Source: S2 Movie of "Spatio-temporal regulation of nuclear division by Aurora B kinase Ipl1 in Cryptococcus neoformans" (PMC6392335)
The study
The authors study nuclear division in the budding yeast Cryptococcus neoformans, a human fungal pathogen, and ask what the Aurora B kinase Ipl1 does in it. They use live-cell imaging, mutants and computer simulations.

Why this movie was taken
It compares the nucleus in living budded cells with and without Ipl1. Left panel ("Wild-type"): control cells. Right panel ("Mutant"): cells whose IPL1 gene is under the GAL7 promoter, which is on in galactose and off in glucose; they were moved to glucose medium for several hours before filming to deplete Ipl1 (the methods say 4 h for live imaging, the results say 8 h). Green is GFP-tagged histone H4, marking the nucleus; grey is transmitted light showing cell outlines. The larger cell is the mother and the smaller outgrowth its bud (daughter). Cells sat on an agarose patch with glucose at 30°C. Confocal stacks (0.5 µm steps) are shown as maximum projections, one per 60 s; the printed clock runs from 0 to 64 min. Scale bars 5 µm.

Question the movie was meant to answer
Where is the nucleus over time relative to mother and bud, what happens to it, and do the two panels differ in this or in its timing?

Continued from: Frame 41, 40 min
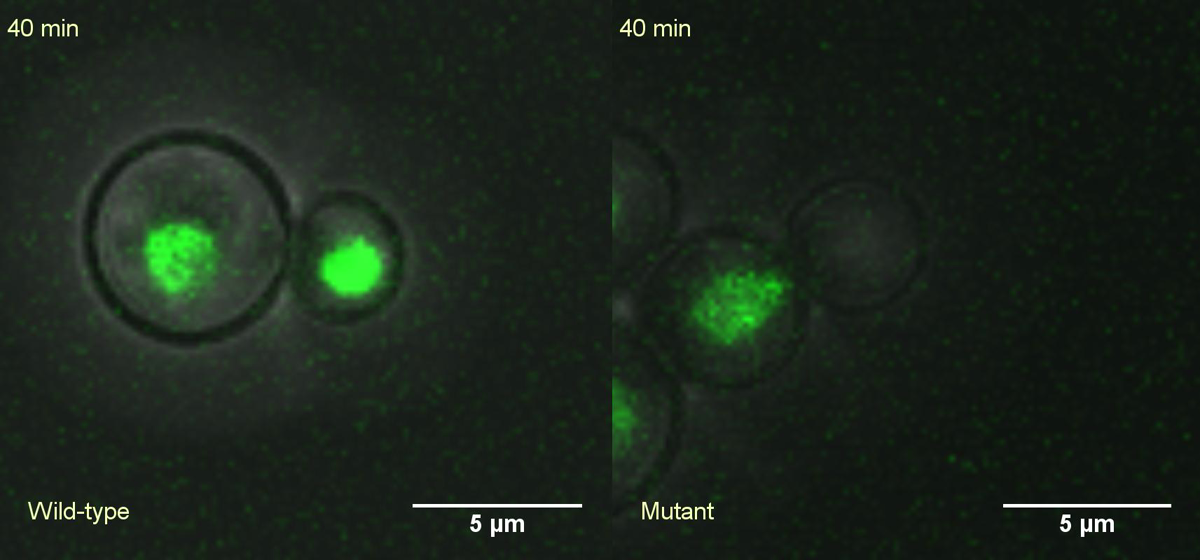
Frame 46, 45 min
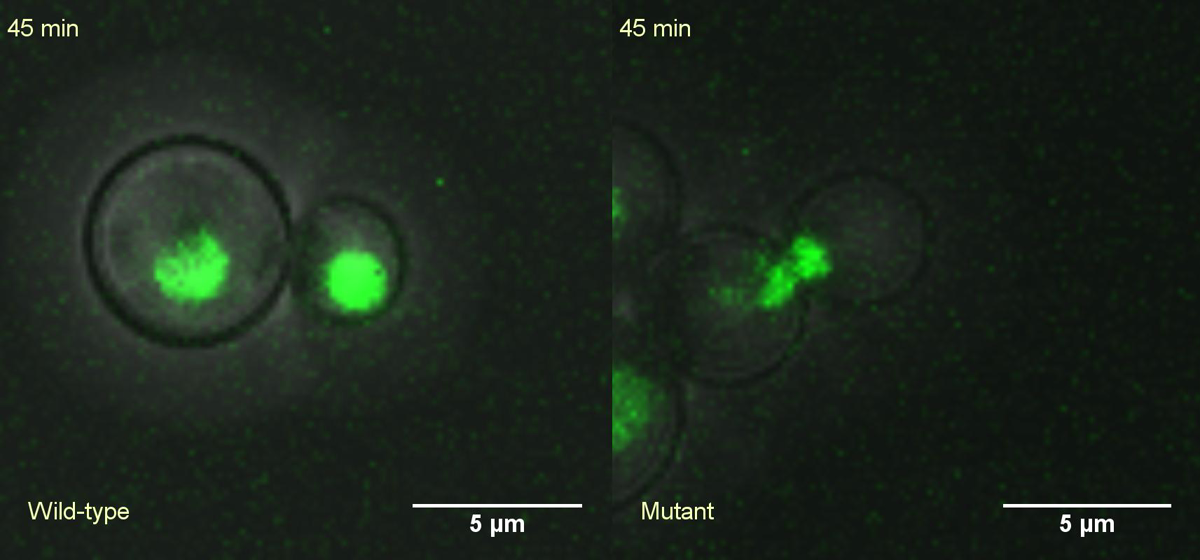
The Ipl1-depleted cell is now moving chromatin into its bud, after one failed pull. The tip seen at 40 min is lost at 41 min, and the mass leans toward the neck again at 42 min. By 43 min a knobbed finger reaches over 1 µm into the bud, about 16 min after the wild-type finger. The front slips back at 44 min while the bulk gathers at the neck. By 45 min bright lobes lie on both sides, with a faint, ragged tail in the mother. The lobes remain joined, so this is passage through the neck rather than division. Dynein probably still pulls with Ipl1 depleted, favouring delay over a block. The chromatin is now narrower and brighter than at 40 min, suggesting condensation, although squeezing also concentrates it.

The wild-type mother's set stays broad and shows a histone-poor pocket from 44 min, possibly a re-forming nucleolus, consistent with a return to interphase. The bud's set rounds up and has grown to about one and a half times its area just after separation, as the mother's has, so both are probably decondensing. The bud's set remains smaller and evenly bright, but it is saturated, so a lag in its decondensation is not established.

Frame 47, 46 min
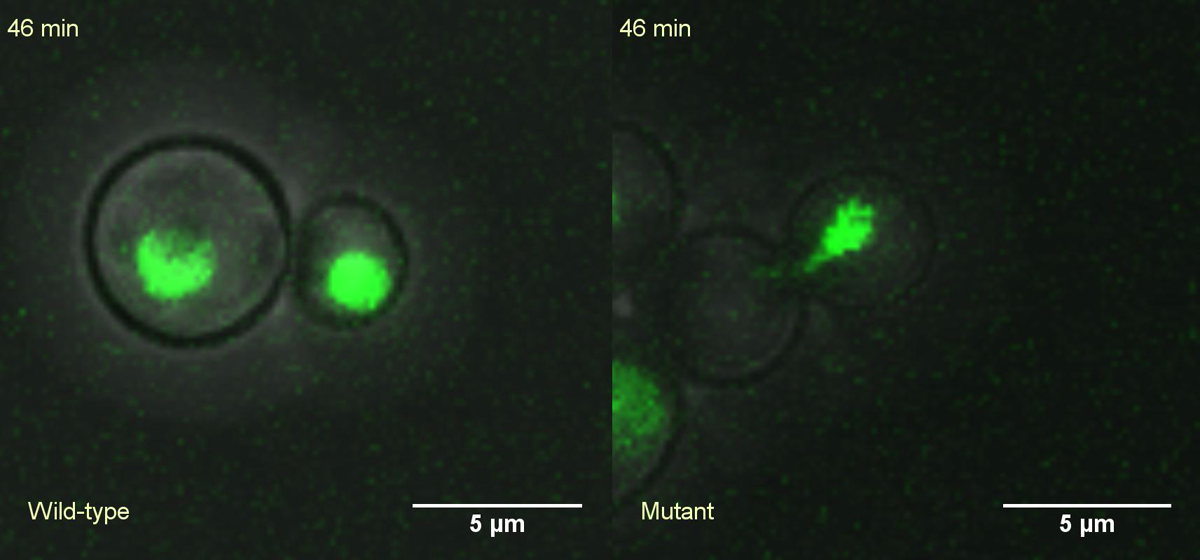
The Ipl1-depleted cell has carried nearly all its chromatin into the bud, the bulk advancing about 2 µm in a minute. The lobe left in the mother at 45 min has joined the one ahead, confirming passage of a single mass rather than division. A tapered tail nearly 1 µm long still points back to the neck, with only faint histone H4 signal behind it in the mother, as in the wild-type transfer. Sustained dynein pulling probably continues, with trailing chromatin dragged behind. Most chromatin crosses about three minutes after the first finger, against about two in wild type, so the lag lies mainly before entry rather than in transit, although some Ipl1 may remain.

The mass stays narrow and bright beyond the neck's squeeze, making condensation likelier. Its jagged outline may be chromosome arms or uneven compaction.

The wild-type mother's set drifts about half a micrometre from the neck, its histone-poor pocket now an open notch, while the bud's set barely changes.

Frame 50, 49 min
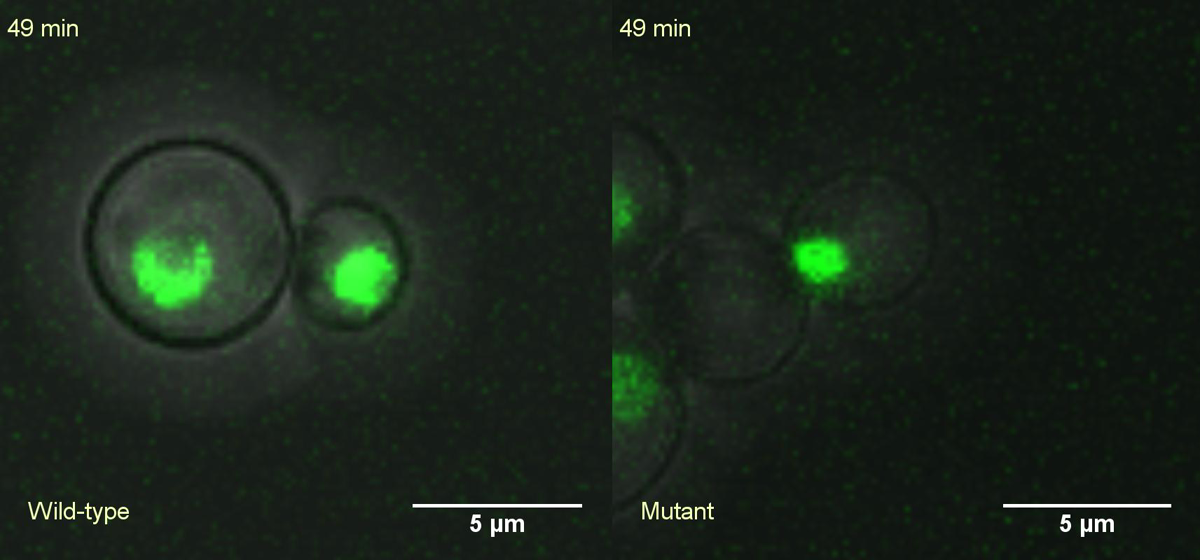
The Ipl1-depleted cell has finished gathering its genome inside the bud and is now holding it, undivided, beside the neck. The trailing chromatin is reeled in by 47 min, leaving no clear histone H4 mass in the mother. The whole set meanwhile recoils about 0.7 µm toward the neck, then another half micrometre by 48 min, and nearly stops. Its compact size, roughly 1.3 by 1.6 µm at 49 min and free of the neck's squeeze, strengthens the case for condensation, so this appears possible with Ipl1 depleted.

The recoil suggests that pulling from the bud has eased or been countered, perhaps as microtubules reposition a spindle for division. The mass lies across the mother-bud axis at 48 min, then turns by 49 min, so it is not held in a fixed orientation. Wild-type chromatin stretched apart about a minute after becoming compact; here two minutes pass without separation, too short to call an arrest.

The wild-type mother's notch fills and reopens, while the bud's set remains smaller and evenly bright, with no further growth since 45 min.

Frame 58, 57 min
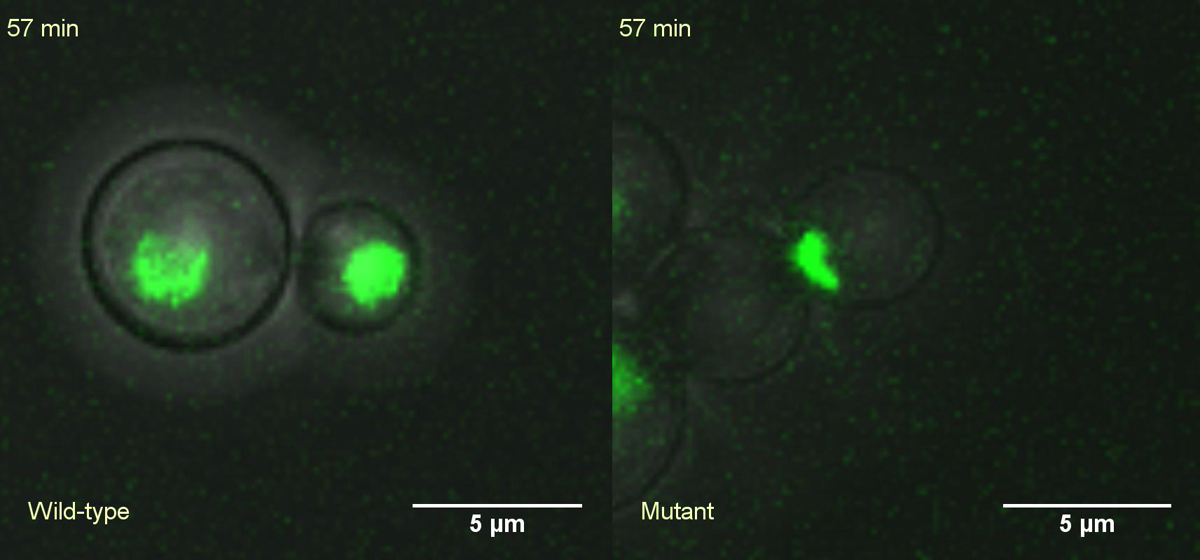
The Ipl1-depleted cell holds its whole genome in the bud, beside the neck, without dividing it. About ten minutes have passed since transfer finished, whereas wild-type chromatin separated within about two. This now looks like delayed or failed segregation, in addition to late entry, though the movie cannot yet distinguish a pause from an arrest.

The mass is not inert: it rounds up by 52–53 min, is notched by 54 and 56 min, and by 57 min becomes a bent bar about 2 µm long and 0.8 µm wide, lying across the mother-bud axis against the base of the bud. Yeasts cluster their kinetochores rather than form a metaphase plate (PMC6034078), so the bar is more likely chromatin stretched by a misoriented spindle, or flattened against the cortex, than an aligned plate. Without Aurora B to release faulty kinetochore attachments, chromosomes could be pulled without parting, but a weak or collapsed spindle would also fit. No second mass appears in the mother.

Up to 55 min the wild-type mother's set stays broad and patchy, and the bud's smaller and evenly bright; after that the wild-type panel repeats one image and shows nothing further.

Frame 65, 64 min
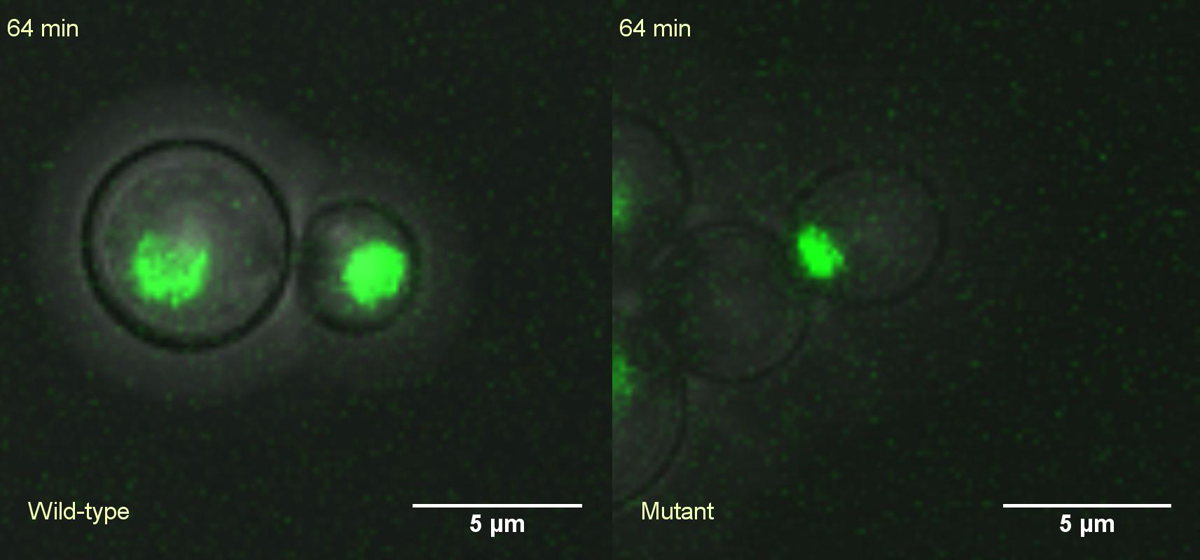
The Ipl1-depleted cell keeps its whole genome in the bud beside the neck, still undivided about 17 minutes after transfer finished; wild type needed about two. The bar at 57 min does not lead to separation: it shortens into a wedge by 58 min, becomes a ragged oval, and at 64 min is a patchier mass about 1.7 by 1.2 µm, with no second set in the mother. It stays compact, so chromatin has not clearly decondensed without dividing. The changing shape suggests microtubules still tug at it without productive anaphase. Failed kinetochore–spindle attachment or a defective spindle could explain this, but histone H4 cannot distinguish them, and the movie ends before showing whether the block is permanent.

The wild-type panel shows a single repeated image throughout this interval, so its stillness is not evidence of biological stability. In these two cells, Ipl1 depletion accompanies late nuclear entry and then prolonged failure to divide.

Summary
*Cryptococcus* builds its bud first, then moves its whole genome into it, condenses and divides it there, and returns one set to the mother. Dynein pulling on microtubules probably drives the move, but only histone H4 is visible here. The wild-type nucleus roams the mother and is drawn toward the neck several times without entering (9–24 min). A chromatin finger enters the bud at 27 min, and transfer is complete by 32 min, leaving one compact mass. This stretches at 33 min, and by 34 min two sets lie over 4 µm apart. Both sets then enlarge by about half by 43–45 min; the mother's becomes patchy from 38 min, while the bud's stays smaller and evenly bright. The wild-type image repeats after 55 min.

The Ipl1-depleted nucleus stays broad in the mother until a first clear pull at 40 min. Its finger enters at 43 min, most chromatin crosses by 46 min, and transfer finishes by 47 min. The compact mass then stays beside the neck, changing shape but undivided, until 64 min.

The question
The movie answers this clearly for these two cells and partly for Ipl1's role. Both nuclei move whole from mother to bud. Wild type enters at 27 min and has divided by 34 min. The depleted cell enters at 43 min, 16 minutes later although its bud had caught up in size by 20–28 min, and shows no division through 64 min, about 17 minutes after transfer. The key frames are 27–34 min for wild type and 36, 40–47 and 64 min for the mutant. One cell each, started at unknown cell-cycle stages, cannot establish an average delay. The movie ends before separating a long pause from arrest, and the mechanism is unseen. Slow gathering of the microtubule-organizing centres, which are scattered in interphase and coalesce before the nucleus moves (PMC6034078), could delay entry, as could weak microtubules or late mitotic entry.

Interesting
1. Wild-type pulls toward the neck repeatedly fail before one holds. Bud-directed microtubules may be captured unstably, or opposing forces may win until the organizing centres have gathered or a mitotic switch is thrown. I am confident of the reversals, not their cause. Imaging tubulin, spindle pole bodies and dynein, with and without dynein, would test this.

2. The wild-type mother's set becomes broad and patchy while the bud's stays smaller and evenly bright. Mitotic exit could differ between compartments, but both sets enlarge by a similar fraction and the bud's is saturated. In the study's separate GFP-PCNA movie, mother and bud nuclei refill in the same frame and the bud's is also smaller, so a size difference is likelier than a delay. Unsaturated, longer imaging with nuclear-import and nucleolar markers would test it.

3. The depleted bud grows to nearly its mother's width (about 4.4 µm), but most of this precedes or accompanies transfer: it is already about 4.2 µm at 46 min and levels off by about 54 min, while the compact chromatin keeps changing shape near the neck. I am confident of the non-division, less so of the cause. A checkpoint arrest is not the obvious explanation: in this yeast, loss of Ipl1 from kinetochores in shugoshin mutants goes with early loss of checkpoint signalling (PMC11774493). Tubulin and kinetochore markers, and removing the checkpoint protein Mad2, would separate attachment failure, spindle collapse and checkpoint arrest.

